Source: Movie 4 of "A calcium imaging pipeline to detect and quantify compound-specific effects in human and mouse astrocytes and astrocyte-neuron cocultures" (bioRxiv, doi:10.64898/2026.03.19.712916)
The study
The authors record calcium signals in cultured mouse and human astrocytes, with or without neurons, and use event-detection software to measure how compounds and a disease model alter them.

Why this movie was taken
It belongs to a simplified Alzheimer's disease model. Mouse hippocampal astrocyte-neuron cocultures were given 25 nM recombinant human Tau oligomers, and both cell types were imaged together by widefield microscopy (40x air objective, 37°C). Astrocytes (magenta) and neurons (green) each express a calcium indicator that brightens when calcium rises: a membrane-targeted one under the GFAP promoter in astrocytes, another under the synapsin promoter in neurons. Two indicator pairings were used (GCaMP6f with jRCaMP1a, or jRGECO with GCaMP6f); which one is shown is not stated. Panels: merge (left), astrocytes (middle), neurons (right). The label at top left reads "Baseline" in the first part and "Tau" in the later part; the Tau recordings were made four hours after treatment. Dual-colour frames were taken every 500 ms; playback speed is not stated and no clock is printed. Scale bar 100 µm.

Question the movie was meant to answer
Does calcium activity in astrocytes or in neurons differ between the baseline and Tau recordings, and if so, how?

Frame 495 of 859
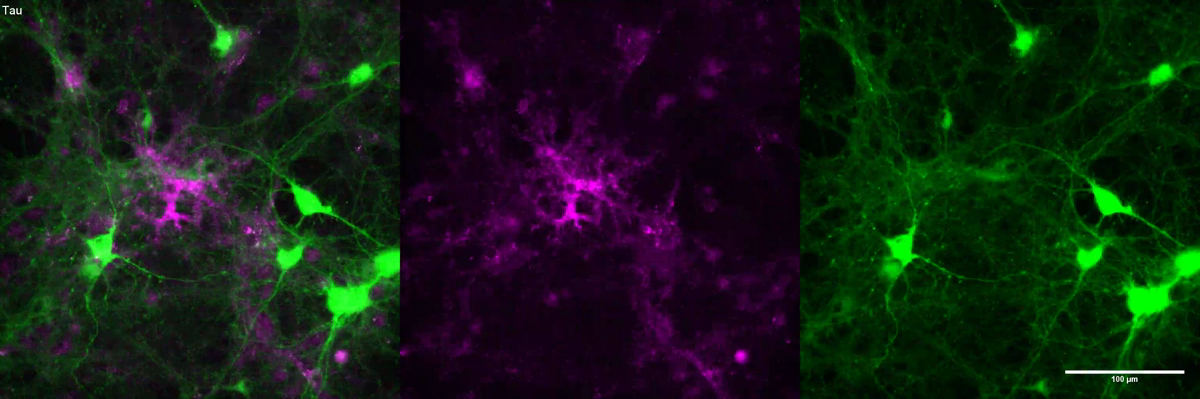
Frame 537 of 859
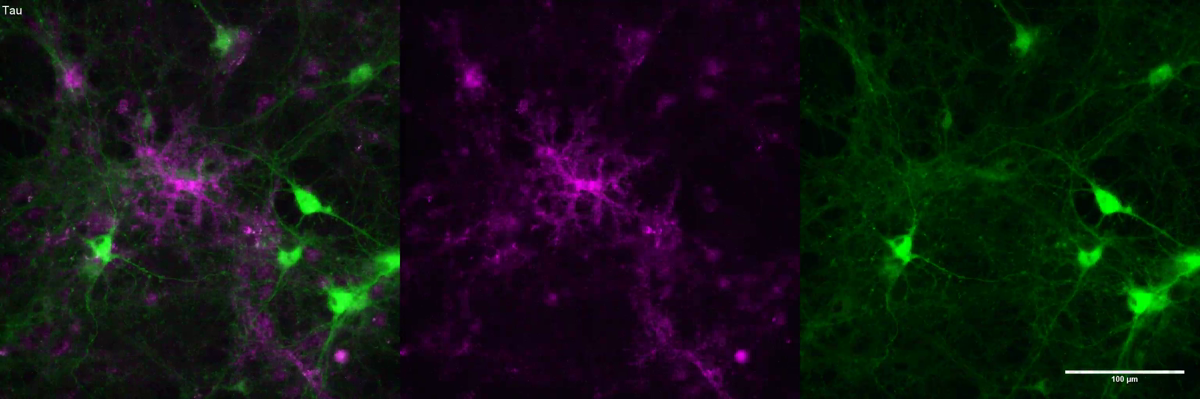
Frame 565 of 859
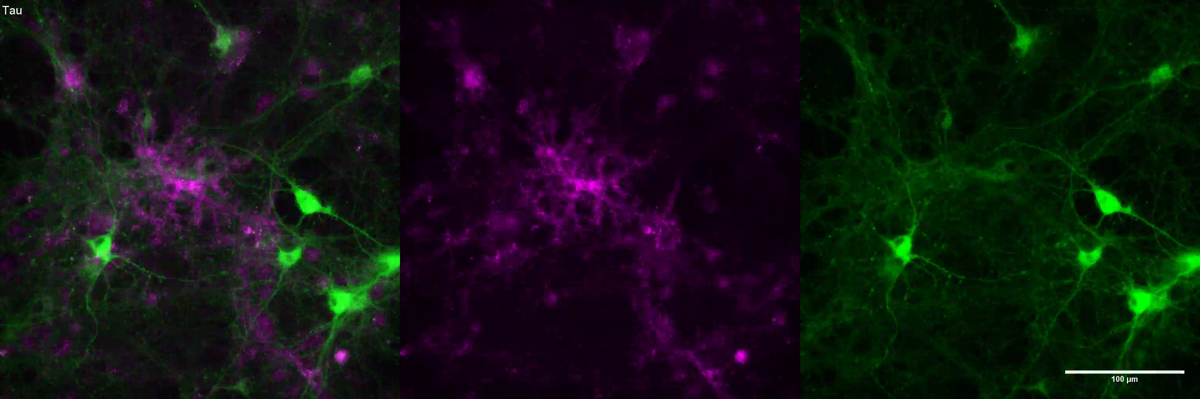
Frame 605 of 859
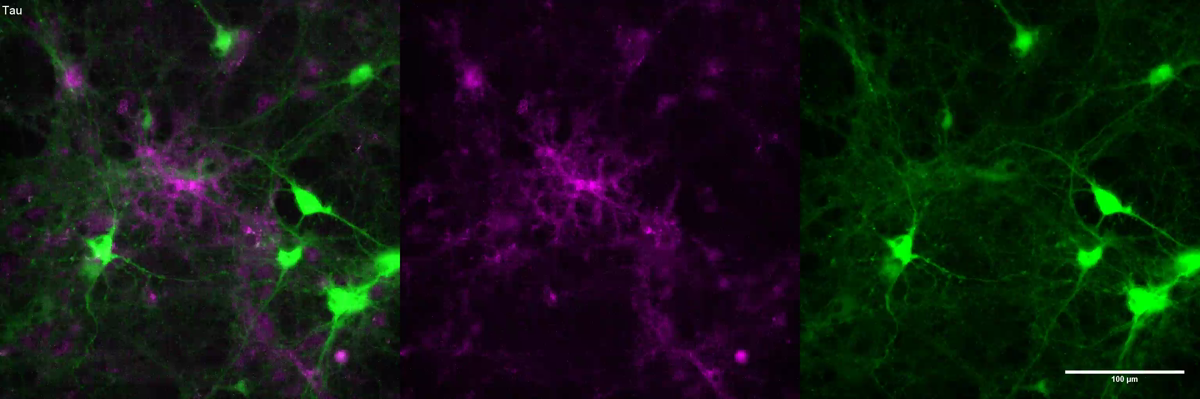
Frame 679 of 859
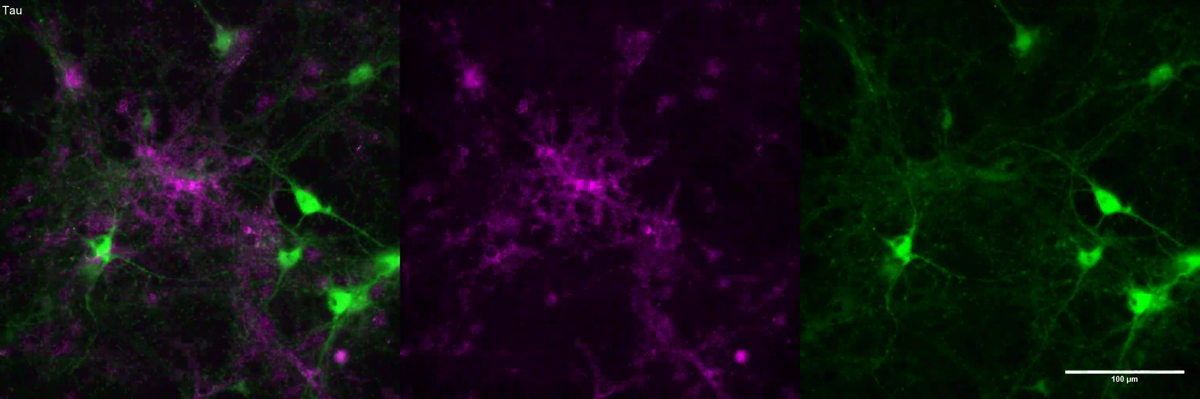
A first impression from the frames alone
Under Tau the network accelerates into a train of small bursts, then falls silent. Seen: bursts shorten from gaps of about 15-17 s to 5-7 s between 605 and 693, with mostly smaller rises. A pause of about 22 s follows, then slower firing. Baseline gaps were 18-37 s. Inference: this looks like a transient change of network mode, not a steady rise in rate. Raised excitability, weaker inhibition or slower glutamate clearance could cause it. Culture drift, handling, light and a chance episode remain open because there is no vehicle control.

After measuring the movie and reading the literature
Burst train under Tau, already plotted by authors
In one Tau recording the whole neuronal network fires a single run of closely spaced, mostly smaller bursts and then pauses for about 20 seconds; this is real, but the paper's own raster plot shows the same burst times, similar runs are described in untreated networks, and whether Tau causes it was not tested.

What cannot be tested comes first: there is one train in one field, no vehicle arm was found, and no other dual-colour movie was available, so whether Tau caused it, and how, is unknown.

What is seen is solid. Neurons in this coculture fire in whole-network bursts. In the baseline recording bursts come 36-76 movie frames apart. In the Tau recording gaps start near 30 frames, close up to seven of 10-14 frames between 605 and 693, open to 44 and 52, and return to 24-28. Seven of seven somata take part in every burst and the field is still. The run of short gaps beats shuffling at three cuts (p=0.0002-0.002), though the field was picked for its train; its baseline does not. The seven bursts at 619-693 rise 22% on average against 34% for the others. Size follows the preceding wait (rho 0.76), and still does on unsaturated pixels (0.72). Against this, no such link appears among eight baseline bursts or eight long-gap Tau bursts, and size does not fully return after the pauses. The 'silence' is no longer than baseline gaps, and burst 681 is not small.

The paper already plots it. The bottom row of Fig. 6N is this field: 17 of 17 Tau lines and 8 of 8 baseline lines match the movie, with rms misfits of 0.26 and 0.43 s. The offset of about 41 frames fits the stated removal of the first 20-40 frames. The match implies 0.42 rather than the stated 0.5 s per frame, so the first reader's seconds may be 16% long. Fig. 6O reports higher neuronal event frequency across 17 pairs; clustering and smaller rises are not described in the passages read.

As a description, a 'transient change of network mode' is fair for this field. As an effect of Tau it is untested: one of three plotted Tau rows has the train, and the other two fire fast without one. In the gabazine figure, activity followed by quiet occurs in treated rows and one untreated row. Cortical cultures are known to fire series of network spikes, later ones weaker, then long silences (PMC3795681), though with gaps near 1 s. Fatigue is therefore the likeliest account, by inference. Excitability, inhibition and glutamate clearance cannot be separated; uptake block elsewhere lengthened bursts.

The finding is real, of a known kind and already plotted. Longer recordings with vehicle and monomer would show whether trains recur after Tau.

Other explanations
(a) Tau itself switches the network into trains, by raised excitability, weaker inhibition or slower glutamate clearance: about 15%. For: rate rises in 17 pairs and this field's train is only in its Tau recording; tau-positive CSF raises pyramidal-cell firing in slices, tau-depleted CSF does not. Against: 2 of the 3 plotted Tau rows fire fast with no such train (row 1 gaps 9-15 s; row 2 two gaps <=7 s; run tests p>=0.46). Nothing here separates the three mechanisms.
(b) Time in culture, added solution or handling over four hours: not excluded, about 13%, and it may act together with the best reading. A full-text search found no mention of vehicle, sham, untreated or solvent; oligomers were prepared with heparin and dithiothreitol, whose carry-over was not tested in what I read.
(c) Imaging, splice, focus, display or compression artefact: under 2%. Against: still field, 7 of 7 ROIs agree, authors' own analysis has the same times.
(d) Steady rate rise with randomly ordered gaps: unlikely in this field (p=0.0002-0.002), but the field was selected; the other two plotted Tau rows are compatible with it.
(e) Light during recording: the baseline was filmed with no train; not otherwise tested.

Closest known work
Nearest: PMC3795681 (opened): cortical cultures fire network spikes in series, later ones weaker, then silences of tens of seconds; adaptation is proposed to end the series. Same: series, weakening, pause. Differs: bicuculline, ~1 s gaps, electrodes, no Tau. Left as new: only slower gaps in a hippocampal coculture recorded after Tau, in one field, already plotted.
PMC5802926 (opened): superbursts of up to tens of seconds in dense hippocampal cultures; inner bursts 100-150 ms apart, far faster.
PMC3770920 (opened): hyaluronidase turns bursts and calcium oscillations into superbursts of 11-100 s in hippocampal cultures, over days.
PMC10127378 (opened): tau-positive CSF raises excitability in hippocampal slices; no culture burst trains in the passages read.
PMC8153059 (opened): blocking glutamate uptake lengthens synchronous bursts with no consistent frequency change; bursts here shrink, so it gives no direct support for slower clearance.

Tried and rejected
Full-field burst sizes: dropped, mesh steps at apparent keyframes. Saturation or raised starting level as the cause of small bursts: rejected, link persists on unsaturated pixels and against a fixed level. Rise versus NEXT gap: none (rho 0.31, p=0.22). Rise versus preceding gap at baseline (n=8) and among Tau gaps >=24 frames (n=8): none. Trains in the other two plotted Tau rows: not found. A neuron channel in Movie 3: none.

